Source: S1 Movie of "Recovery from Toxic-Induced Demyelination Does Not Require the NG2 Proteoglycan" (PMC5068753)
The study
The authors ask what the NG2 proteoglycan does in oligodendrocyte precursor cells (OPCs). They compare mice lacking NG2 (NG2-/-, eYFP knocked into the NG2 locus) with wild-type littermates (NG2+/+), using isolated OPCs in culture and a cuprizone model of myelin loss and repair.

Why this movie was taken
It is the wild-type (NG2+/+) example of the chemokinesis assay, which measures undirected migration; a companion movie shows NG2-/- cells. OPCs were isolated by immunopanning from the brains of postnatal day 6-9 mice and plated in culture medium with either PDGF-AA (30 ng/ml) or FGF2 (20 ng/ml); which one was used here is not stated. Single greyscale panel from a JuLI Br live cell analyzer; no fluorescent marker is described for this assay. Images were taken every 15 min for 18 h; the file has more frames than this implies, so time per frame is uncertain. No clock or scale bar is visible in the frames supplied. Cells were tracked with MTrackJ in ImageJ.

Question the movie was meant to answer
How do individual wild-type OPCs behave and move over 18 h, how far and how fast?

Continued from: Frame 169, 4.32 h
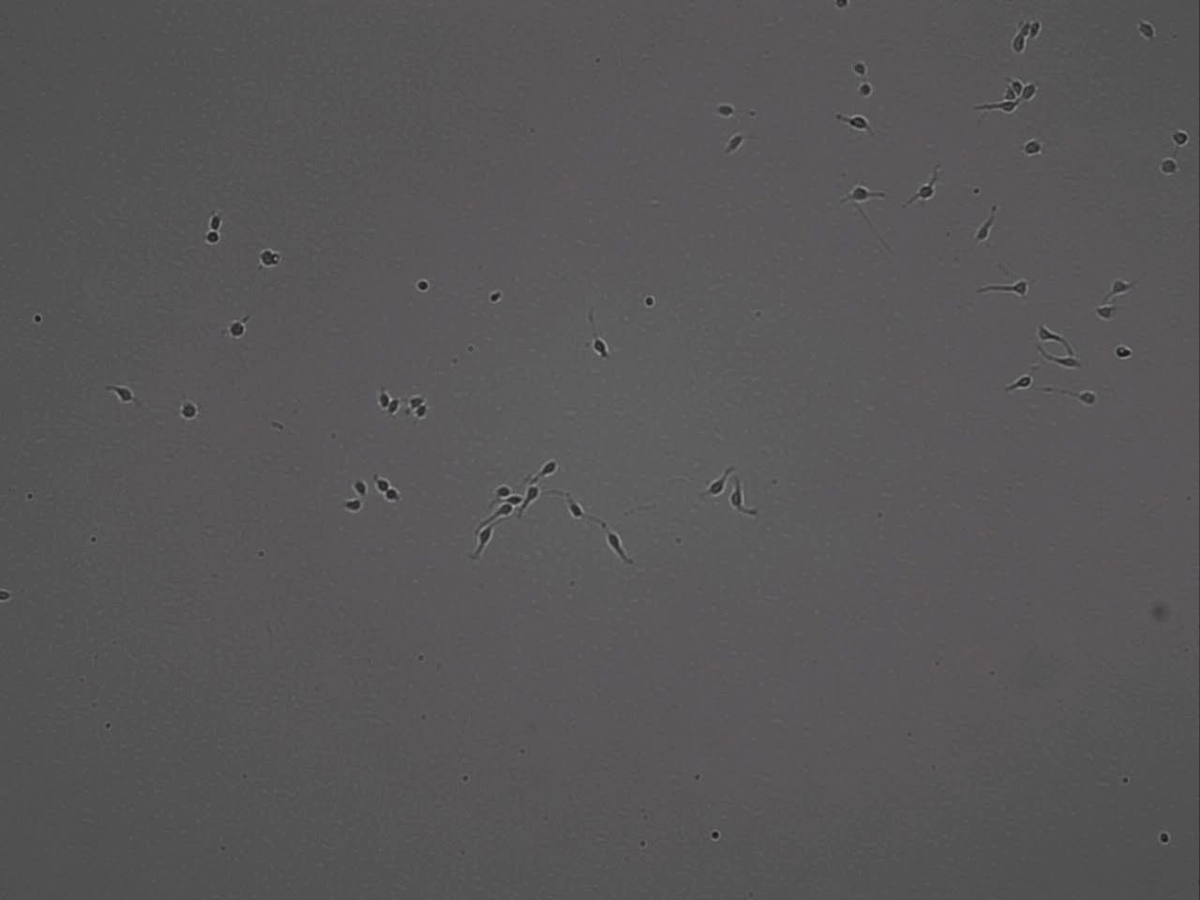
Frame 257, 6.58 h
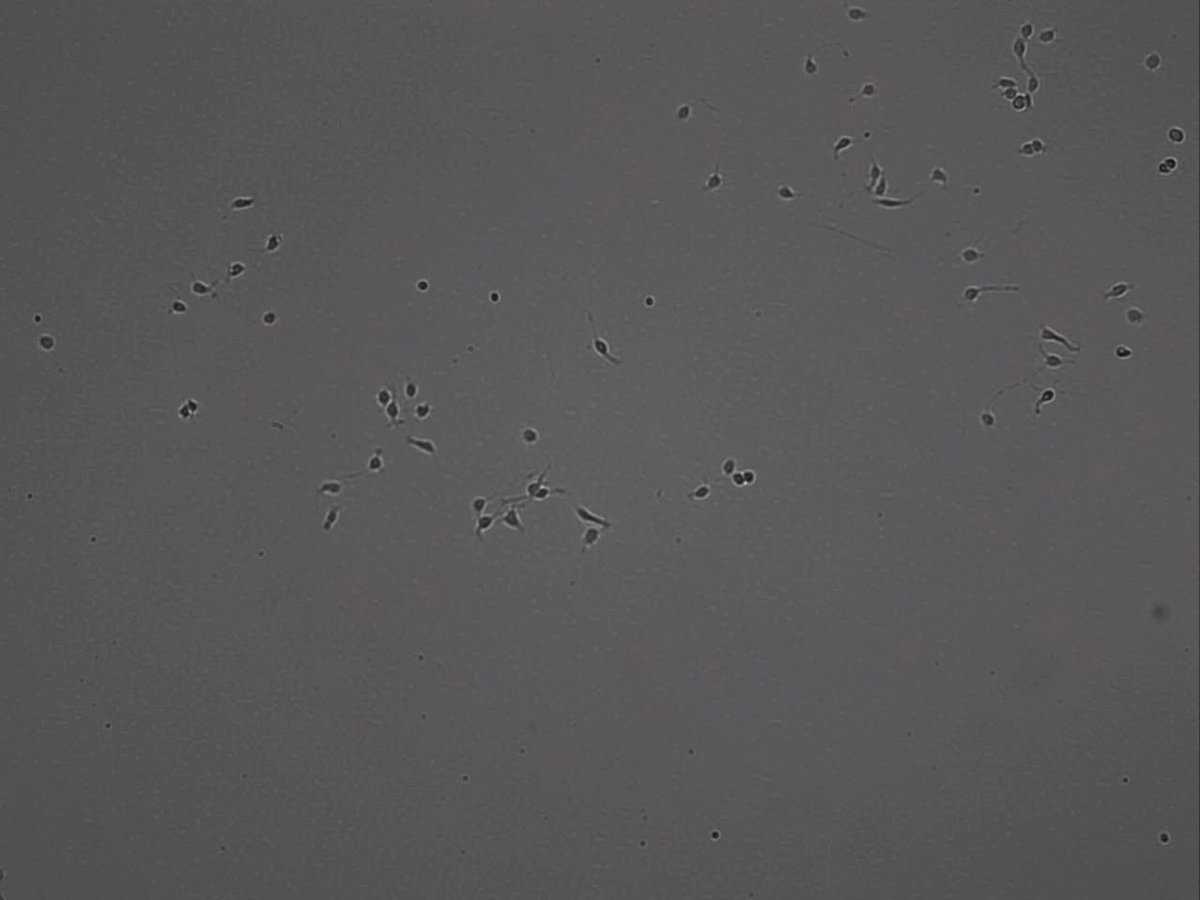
Division and travel are both continuing: about ten more precursors have cleaved, again with neighbours dividing in quick succession. The cell holding the thin line split first, then its bipolar neighbour rounded and split; both cells of the isolated pair right of the central cluster did likewise. At upper left, six cells from three recent parents have scattered, whereas the four-cell clump below them stays close, so daughters disperse unevenly.

Two cells show that movement need not produce displacement. The isolated cell above the cluster slid up and down its axis and finished almost where it began, while the cell with the long horizontal process shuttled its soma between ends, reversing its polarity. Probably both ends keep adhesions and contractile dominance switches between them. Path length therefore exceeds net distance here.

The line survived its cell's division and remains after the nearby daughter left, so a loose fibre or abandoned membrane now fits better than a living process.

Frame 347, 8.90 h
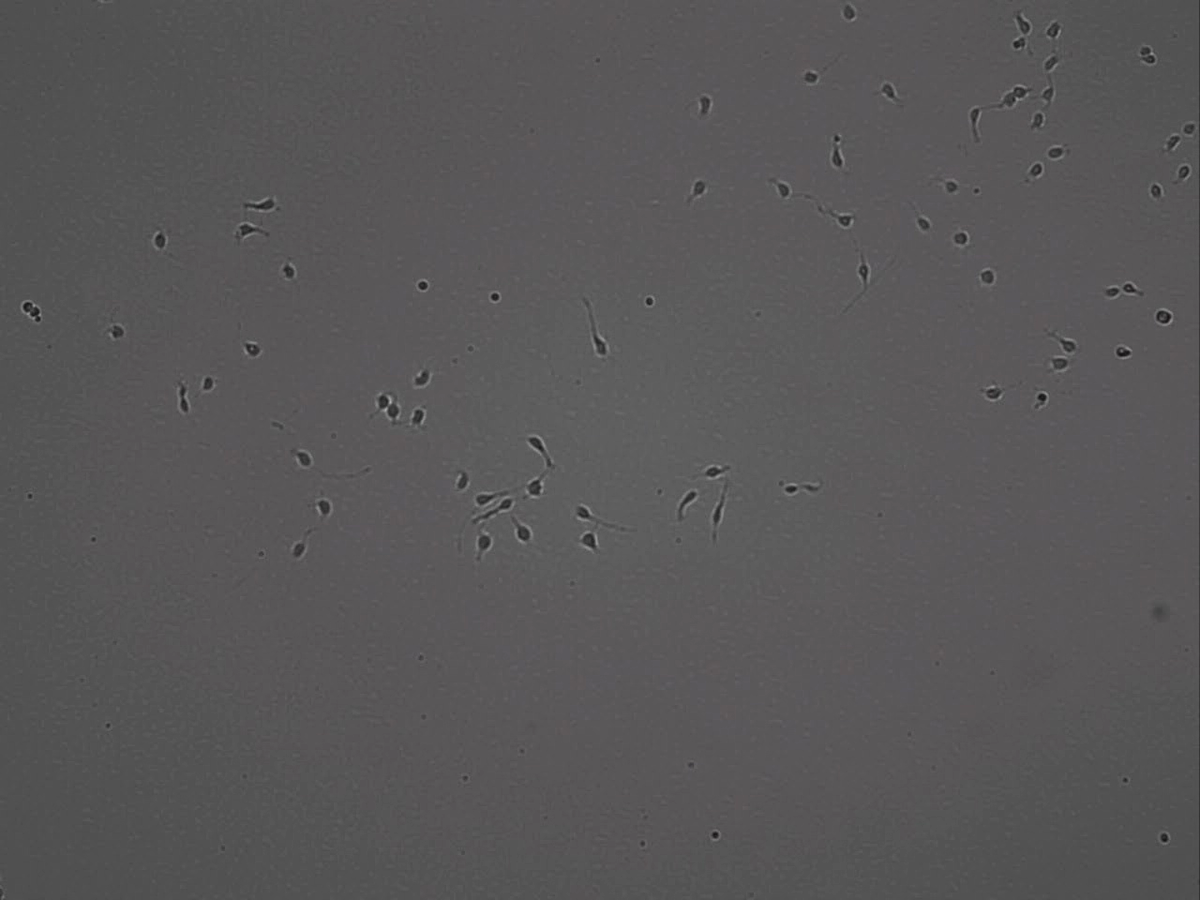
The line now behaves as a loose fibre being pulled by cells: after two neighbouring precursors reached it, one put a process across it, and the fibre swung to a new angle and travelled with that soma. This fits traction: adhesions probably grip the fibre while actomyosin contraction hauls the cell forward.

Division continues. A sphere in the crowded group split early; near the right edge, one cell rounded, cleaved, and within a frame or so its daughters were regrowing processes; another split late at upper right, and the far-left sphere probably did too, beside a particle that stayed put. The sister spheres right of the central cluster polarised and dispersed in different directions.

Rounding remains ambiguous: the compact cell above the central cluster elongated toward its neighbours without dividing. The isolated cell above it again shuttled and finished near its starting place, whereas the one with the long horizontal process withdrew it and became nearly stationary.

Two cells are probably dying. At the top edge, an oval cell abruptly became a dark sphere, then shrank to a small two-lobed body without producing spread daughters, and a hooked cell at right has shrunk to a small dark body and stopped moving.

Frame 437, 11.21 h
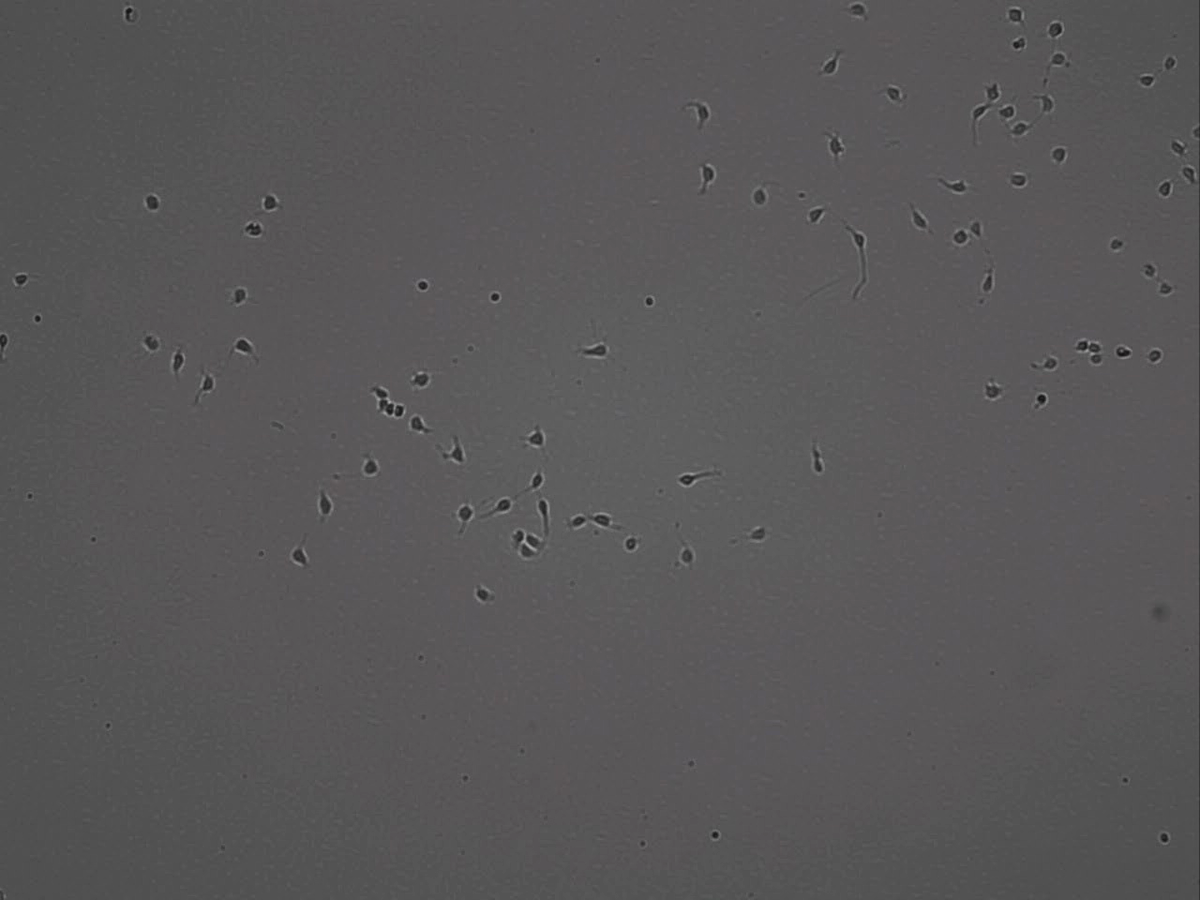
Division keeps feeding the moving population. The far-left sphere did cleave: its daughters parted in opposite directions, leaving the particle behind. Several right-hand and central-cluster cells also rounded and split. One of the upper-left pair looked notched partway through, but it is still a single compact body with a refractile spot, so the notch need not have been a furrow. One of two sisters at right elongated, then travelled up beside a compact neighbour while the other lagged, so equal division does not impose equal motility.

The cell gripping the fibre slid its soma down to it, then back up, keeping a long process on the fibre, which swung as the process shifted. Traction can therefore move the fibre without carrying the cell forward, probably because upper adhesions regained the contractile advantage. By contrast, the lower-left cell with a long process drew its soma several widths along it, making real displacement.

The isolated cell above the cluster shortened its process and turned its axis sideways, staying nearly in place, probably repolarising. The shrunken hooked cell and the small dark body at the top edge never moved, supporting death.

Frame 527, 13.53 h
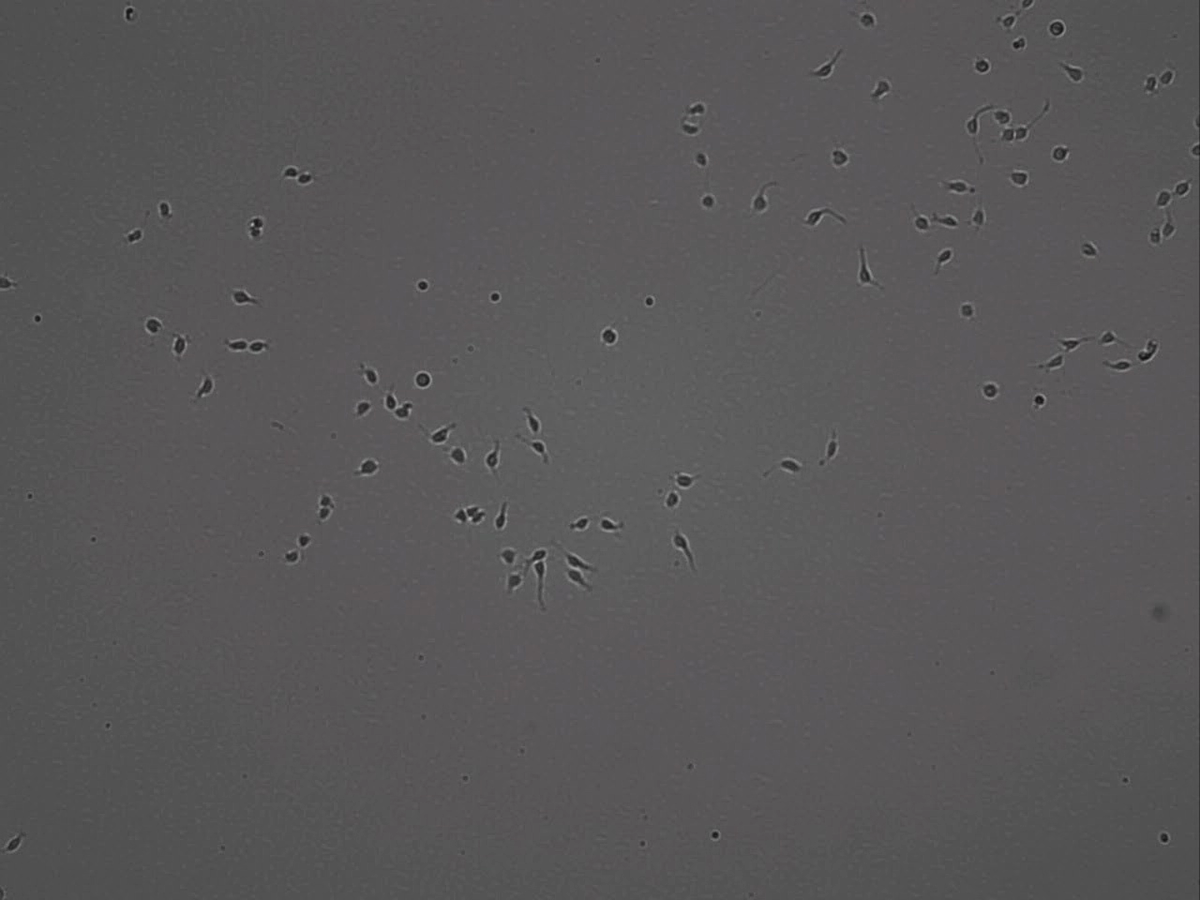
Division peaks again on the left while cells keep shuttling. Two neighbours below the four-cell clump, sisters from one earlier division there, cleaved within a frame or two of each other, about nine labelled hours after their own birth. At upper left two more split, their daughters soon separating. The notched cell beside them first became a smooth, bright-rimmed sphere and only then furrowed, so its doublet is recent. Both cells of the upper-middle pair also rounded and split late.

The cell that had gripped the fibre lost contact with it early: the fibre stayed where it was as the soma slid down, part of the way up, and down again, ending about two soma widths lower. Its adhesion to the fibre has probably released. A lower-middle cell likewise stretched a process, pulled its soma up along it and left a tail, with little net gain. By contrast, a cell at lower right moved several soma widths toward a neighbour.

At right, compact touching cells became elongated and spread out. The isolated cell above the cluster drew in its processes and is now a bright-rimmed sphere. Mitotic rounding is now likelier than the repolarisation I suggested, but it has not cleaved, and loss of adhesion before death would look similar.

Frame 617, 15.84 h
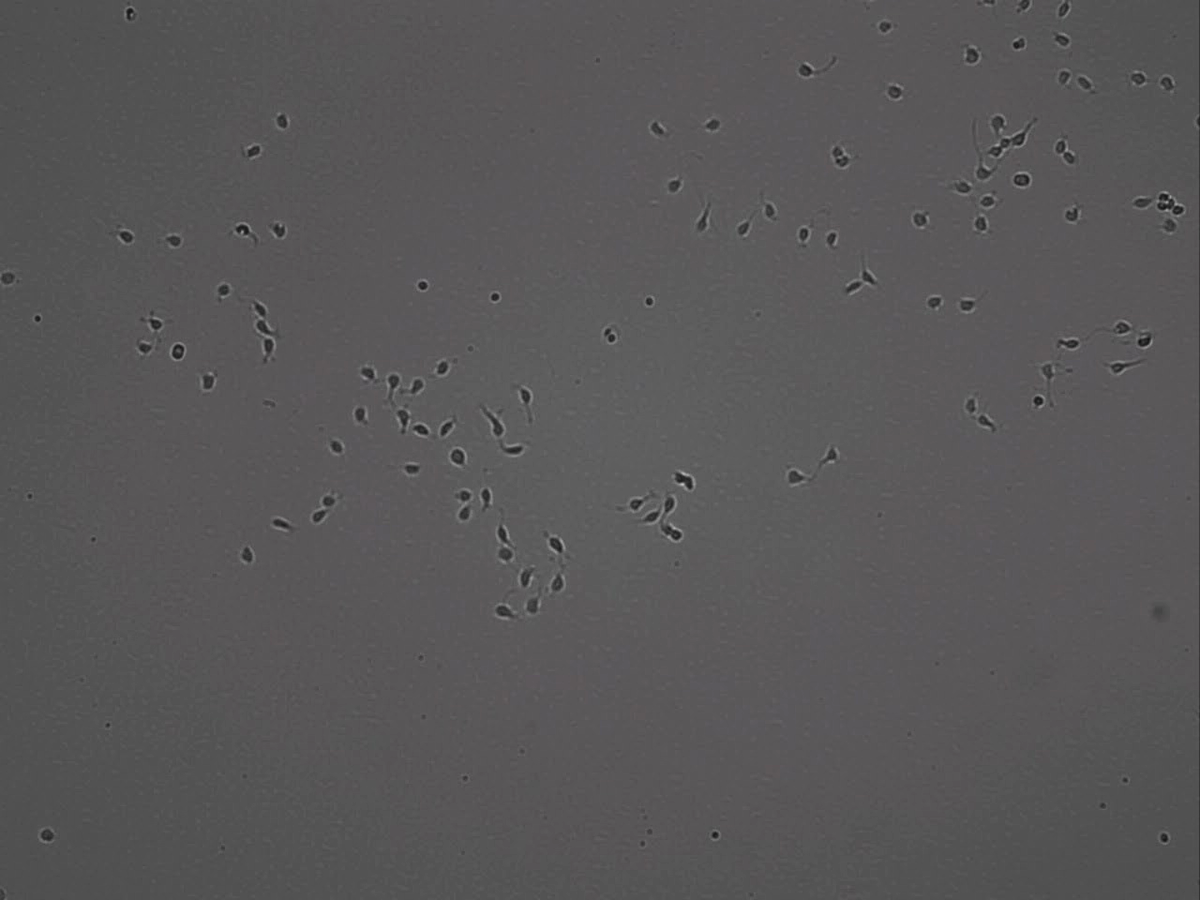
Another wave of division is spreading through the precursors, and daughters disperse to very different extents. The cell left of the central cluster split early, and its daughters moved apart in opposite directions. The upper-left doublet has also parted, though one member remains dark and hooked. One upper-right sphere stayed round for about an hour by the labels before cleaving; a second furrowed late and then looked single again, perhaps because one daughter lies over the other.

The sphere above the central cluster probably died. It did not pinch into two equal daughters but collapsed within a few frames into a dense dark body, a smaller fragment and a pale swelling, and the remains have not moved since. Condensation with blebbing would explain this, so rounding there preceded death rather than cytokinesis.

A neighbour of the former fibre-gripping cell rounded and divided first, and the gripping cell followed. The fibre has left its old place; as it went, a similar straight, thin line appeared beside another newly divided pair nearby and then moved with adjacent cells, so they probably dragged it away.

Two lower-middle cells crossed several soma widths to join a small group, where two cells have just rounded and split. Such gatherings may be chance or contact-mediated; the population still shows no shared heading.

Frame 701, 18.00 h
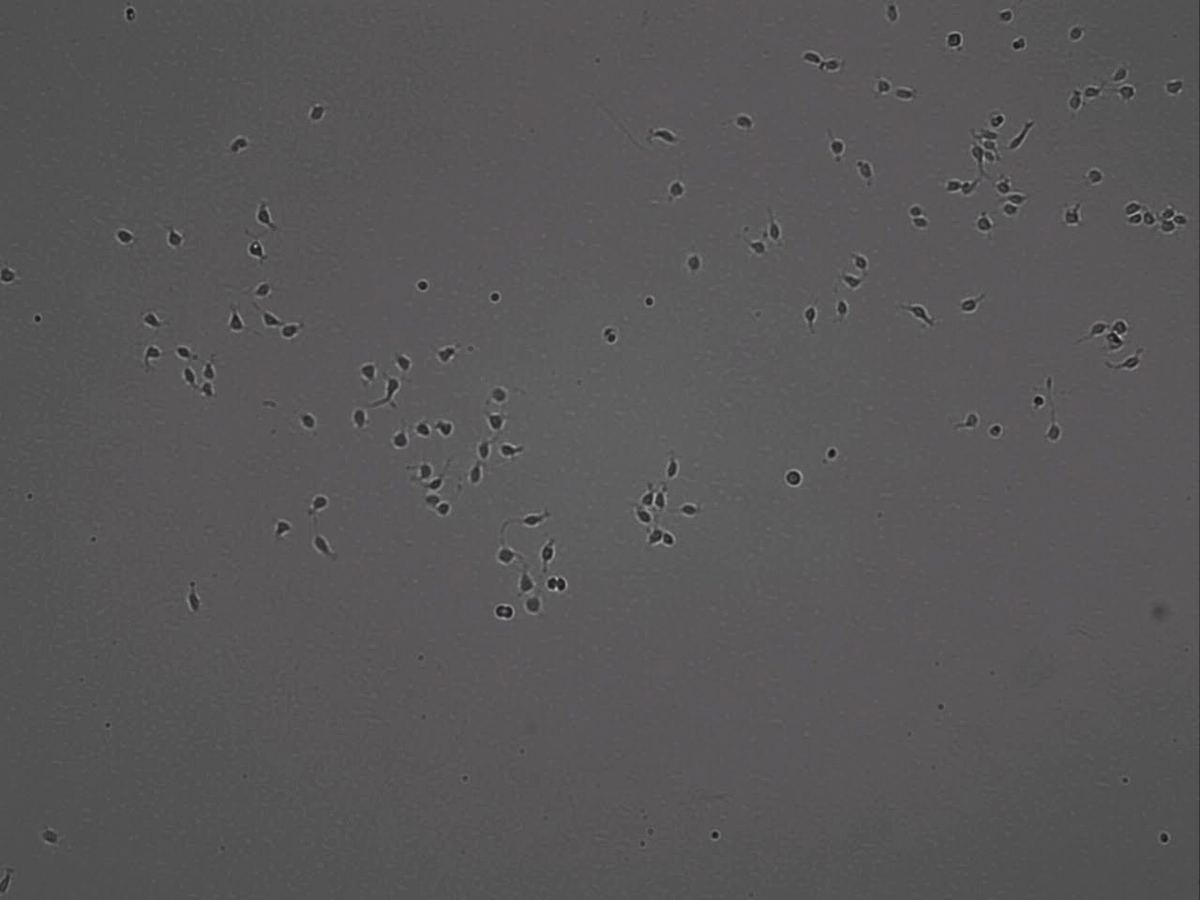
Migration and proliferation continue to the end. At right, a precursor beside the immobile shrunken cell extended its process, then its soma slid past that body, leaving a long thin tail. The front probably anchored, contractility hauled the nucleus, and rear adhesions lagged. At lower left, another cell crept outward several soma widths. In the upper middle, a straight thin line, probably the same fibre, again swung and shifted beside one cell after another.

The upper-right sphere and the left-hand sphere both resolved into daughters early. Two upper-middle cells and another left-hand cell rounded and split in mid-interval, a stationary upper-right cell split late, and two in the lower-middle group are newly paired spheres. OPCs thus stay in cycle to the end of the recording.

Not all fare well: of two joined cells right of the lower-middle group, one shrank to a small dark body, while its partner rounded up without cleaving. Near the shrunken cell at right, another precursor with a process condensed just as abruptly. Both are probably dying. The remains above the central cluster have not changed, as expected for a dead cell.

Overall, these wild-type cells move intermittently, reverse often and share no heading, so path length exceeds net distance.

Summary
Wild-type OPCs combine process-led migration with proliferation. At 0.00 h they are sparse, mostly simple unipolar or bipolar cells. A process extends and holds, then the soma slides into it, often leaving a thin tail (0.46-1.34 h, 2.47 h, 18.00 h). This fits adhesion at the front and actomyosin contraction behind the nucleus, although neither was imaged. Polarity is unstable: many processes are withdrawn, some somata shuttle along their axis, and an anchored tail can become the new leading process (4.32-13.53 h).

Division begins by 0.05 h and continues throughout. Cells usually round, cleave, become ragged, then regrow processes and separate to varying degrees. About 37 cells at 0.00 h become roughly 115 by 18.00 h, mainly through division, though some cross the field edges. PDGF-AA or FGF2 is known to sustain both behaviours. Some cells die instead: several condense to small, immobile dark bodies (from about 8 h on), including the isolated cell above the central cluster after it had rounded up (15.84 h). No branched, differentiating oligodendrocyte is evident.

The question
Partly answered. Individual OPCs move in bursts, pause, reverse and share no common heading: across 114 mobile track segments, headings cancel almost completely (mean resultant length 0.02). Single steps cover about one soma width, and the median segment ends about three soma widths from its start, only a third of the path covered. The isolated cell above the central cluster roamed over nearly four soma widths yet was about one soma width from its start when it rounded up (13.53 h).

True speeds need a scale and reliable timing. The file holds only about 280 distinct images; at the stated 15 min each that is about 70 h, not 18 h. Biology agrees that the labels probably understate time: two sisters re-divided nine labelled hours after birth, against mean OPC cycles of 22-28 h in other cultures (PMC1481529), and cell number tripled. The companion NG2-/- movie, measured the same way, gives similar step sizes and a similar net-to-path ratio, so this pair of fields alone shows no large effect of NG2 on random movement.

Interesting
1. *Sisters divide together.* The two lower-left sisters cleaved within a frame or two of each other (13.53 h), and other close neighbours also divide in quick succession (4.32, 6.58 h). Sister OPCs have correlated cycle times elsewhere (PMC1481529). Sure for this pair, unsure of kinship in the rest. Test by lineage tracking with a FUCCI reporter, comparing sisters with unrelated neighbours.

2. *Families remain grouped.* Touching groups persist while the lower field stays nearly empty at 18.00 h. Reversals may limit spread, or cell contact may retain daughters. Sure of the grouping, unsure of the cause. Compare tracks with non-interacting random-walk simulations, vary density, and block candidate adhesion molecules.

3. *A loose fibre swings and shifts with cells touching it* (8.90-11.21 h). OPCs may grip and pull it, revealing their traction. A line of similar length moves with upper-middle cells from about 14 h to 18.00 h and is probably the same fibre, passed from cell to cell. Moderately sure of pulling. Test with traction-force microscopy or defined fibres, with and without blebbistatin.

